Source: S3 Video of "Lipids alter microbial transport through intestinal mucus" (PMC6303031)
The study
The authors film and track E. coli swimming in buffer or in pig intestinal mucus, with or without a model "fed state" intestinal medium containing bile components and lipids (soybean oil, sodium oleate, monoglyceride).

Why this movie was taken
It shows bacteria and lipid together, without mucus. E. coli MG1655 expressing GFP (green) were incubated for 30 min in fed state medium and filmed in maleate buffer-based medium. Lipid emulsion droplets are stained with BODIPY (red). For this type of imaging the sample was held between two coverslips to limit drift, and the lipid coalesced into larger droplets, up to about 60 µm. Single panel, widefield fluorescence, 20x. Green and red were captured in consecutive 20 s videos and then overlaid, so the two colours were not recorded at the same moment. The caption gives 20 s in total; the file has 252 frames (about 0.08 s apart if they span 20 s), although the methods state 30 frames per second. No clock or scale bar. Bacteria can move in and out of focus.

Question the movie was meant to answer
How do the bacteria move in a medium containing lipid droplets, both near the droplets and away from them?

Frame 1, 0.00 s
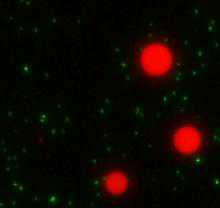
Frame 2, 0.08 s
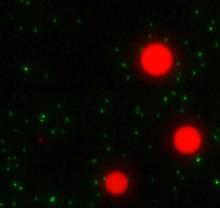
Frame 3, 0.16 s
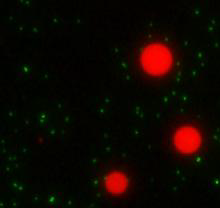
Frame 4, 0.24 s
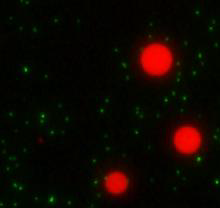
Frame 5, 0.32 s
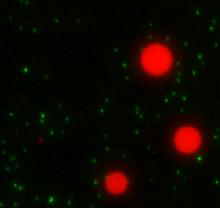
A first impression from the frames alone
A small free lipid drop acts as a passive flow tracer and shows drift of about 2 µm/s. Seen: the three large drops stay fixed, but the small one moves steadily by about 40 µm over the clip, up and to the left. Several slow bacteria move broadly the same way; an isolated cell in the left half glides smoothly, slowly at first and then faster, for about 65-70 µm. Inference: much of the slow population's motion, with a median near 5 µm/s in the notes, may be advection rather than weak swimming, so the motile fraction may be overstated. The two channels were filmed one after the other, so this drift does not apply exactly to the bacterial video, and flow can vary with depth.

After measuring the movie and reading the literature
Slow current carries some bacteria past fixed droplets
In this one film a faint lipid drop, and 11 of the 19 slowest, smoothest bacteria that could be followed for long, move the same way as if carried by a weak current, but most tracked bacteria move faster and correcting for the current barely changes their typical speed.

The question is whether slow bacteria in this lipid film swim weakly or are carried by moving liquid. What is missing comes first: no passive tracer was filmed together with the bacteria, depth is unknown, and no second buffer film could be tested. The tracks painted on S1 and S2 defeated my measurement, which failed on S4, where the answer is known.

The faint lipid drop is real and moves up and left at 1.07 px/s, while 3 of 3 large drops are nearly fixed and creep elsewhere. The first reader's scale was too large. The Fig 4 bar gives about 1.27 um per pixel, so the drop travels about 27 um at about 1.4 um/s; the clock is uncertain because 252 frames in 20 s do not match 30 fps.

The drop was filmed at another time, so the test must come from the green film. Of 72 long tracks, 19 are slow and smooth, chosen without looking at direction; 11 of 19 go up and left, 8 do not. The densest velocity cluster holds 19 of 100 tracks, 3 at the mirror velocity. Randomised directions match that in 0.35 percent of sets or fewer. Ten of the 11 drifters speed up and slow down together in x (mean pairwise r 0.39 at 21 and 28 frames, 0.68 at 42). This is weak at 14 frames, mostly absent in y, absent in the other eight, and not significant for all 19 together at 21 frames. Two nearly still green cells show no consistent shared jitter, which argues against stage motion.

A weak current carrying these 11 cells and the drop is the best explanation, about 0.75 likely. That the 11 are non-motile is inferred from small scatter, which noise limits. Depth-dependent flow is only a guess.

Two parts of the claim fail. The accelerating left-hand cell goes from about 0.3 to 2.9 px/s while its neighbours do not, so it is poor evidence. And drift does not explain much of the population's motion: subtracting it moves the median from 3.48 to 3.45 px/s, although the fraction under 2 px/s rises from 0.22 to 0.30.

The authors name solution drift as something to limit. Their Fig 3 speeds come from separate 40x films, and I found no motile fraction for this film, so nothing published is shown to be overstated. The nearest paper opened already separates swimmers from drift by motion against the current. Left as new is the size of one film's drift, so interest is low. Beads in the green channel, or a focus series with killed cells, would settle it.

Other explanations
1. Stage or image drift: about 4 percent. Against: 3 of 3 large drops creep another way in red; 2 nearly still cells in green lack the motion. For: one still cell correlates +0.42 with the gusts, though the other gives -0.42.
2. Weak directed swimming of slow cells: about 12 percent. For: 8 of 19 slow tracks go elsewhere; track 78 accelerates alone; drop filmed at another time. Against: shared gusts in 10 of 11 drifters and small detrended scatter.
3. The single drop moves for its own reason (self-propulsion, surface-tension flow, pushing by bacteria) and agreement is chance: about 6 percent. For: n=1, and not simultaneous. Against: similar velocity to the cell cluster.
4. Tracker or compression artefact: about 3 percent. Against: the motion is visible by eye and in the authors' overlays. For: 1-2 px noise does limit the diffusion estimates.

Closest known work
Nearest: PMC9069135 (opened by passage), B. subtilis in a holographic microscope: under thermal drift only cells moving counter to it were taken as motile, a classifier trained with and without flow separates motile from non-motile, and several drift planes are noted. Same: passive cells ride bulk flow and must be told from swimmers. Differs: heat-driven flow, other species, no lipid. Left as new: only the size of the residual drift in this one film and shared gusts in its slow cells. PMC6303031 (source, opened): same field; names drift, does not quantify it in the text read. PMC6457493 (opened by passage): sperm chambers sealed to prevent drift. PMC4659942 (opened by passage): 3D bacterial tracking; passages found do not treat chamber drift. PMC12423643: search listing only.

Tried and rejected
Mean velocity of all 125 tracks as drift: CI includes zero in both components. Slowest 10 tracks (under 2 um/s at the old scale): no significant direction, Rbar 0.30, p 0.42. Tracks with D 0.2-0.4 px2/s: no common direction (n=17, Rbar 0.04). Spatial flow map: too noisy. Low scatter alone admits straight fast swimmers, so a speed cap was added. First mode null excluded the observed mode; redone. Gusts over all 19 slow tracks: r 0.05, p 0.10 at 21 frames. Drift in S1/S2: two methods failed the S4 control. Named accelerating cell as drift evidence: rejected. 60 um drop as ruler: replaced by the Fig 4 bar. Searches gave nothing closer.

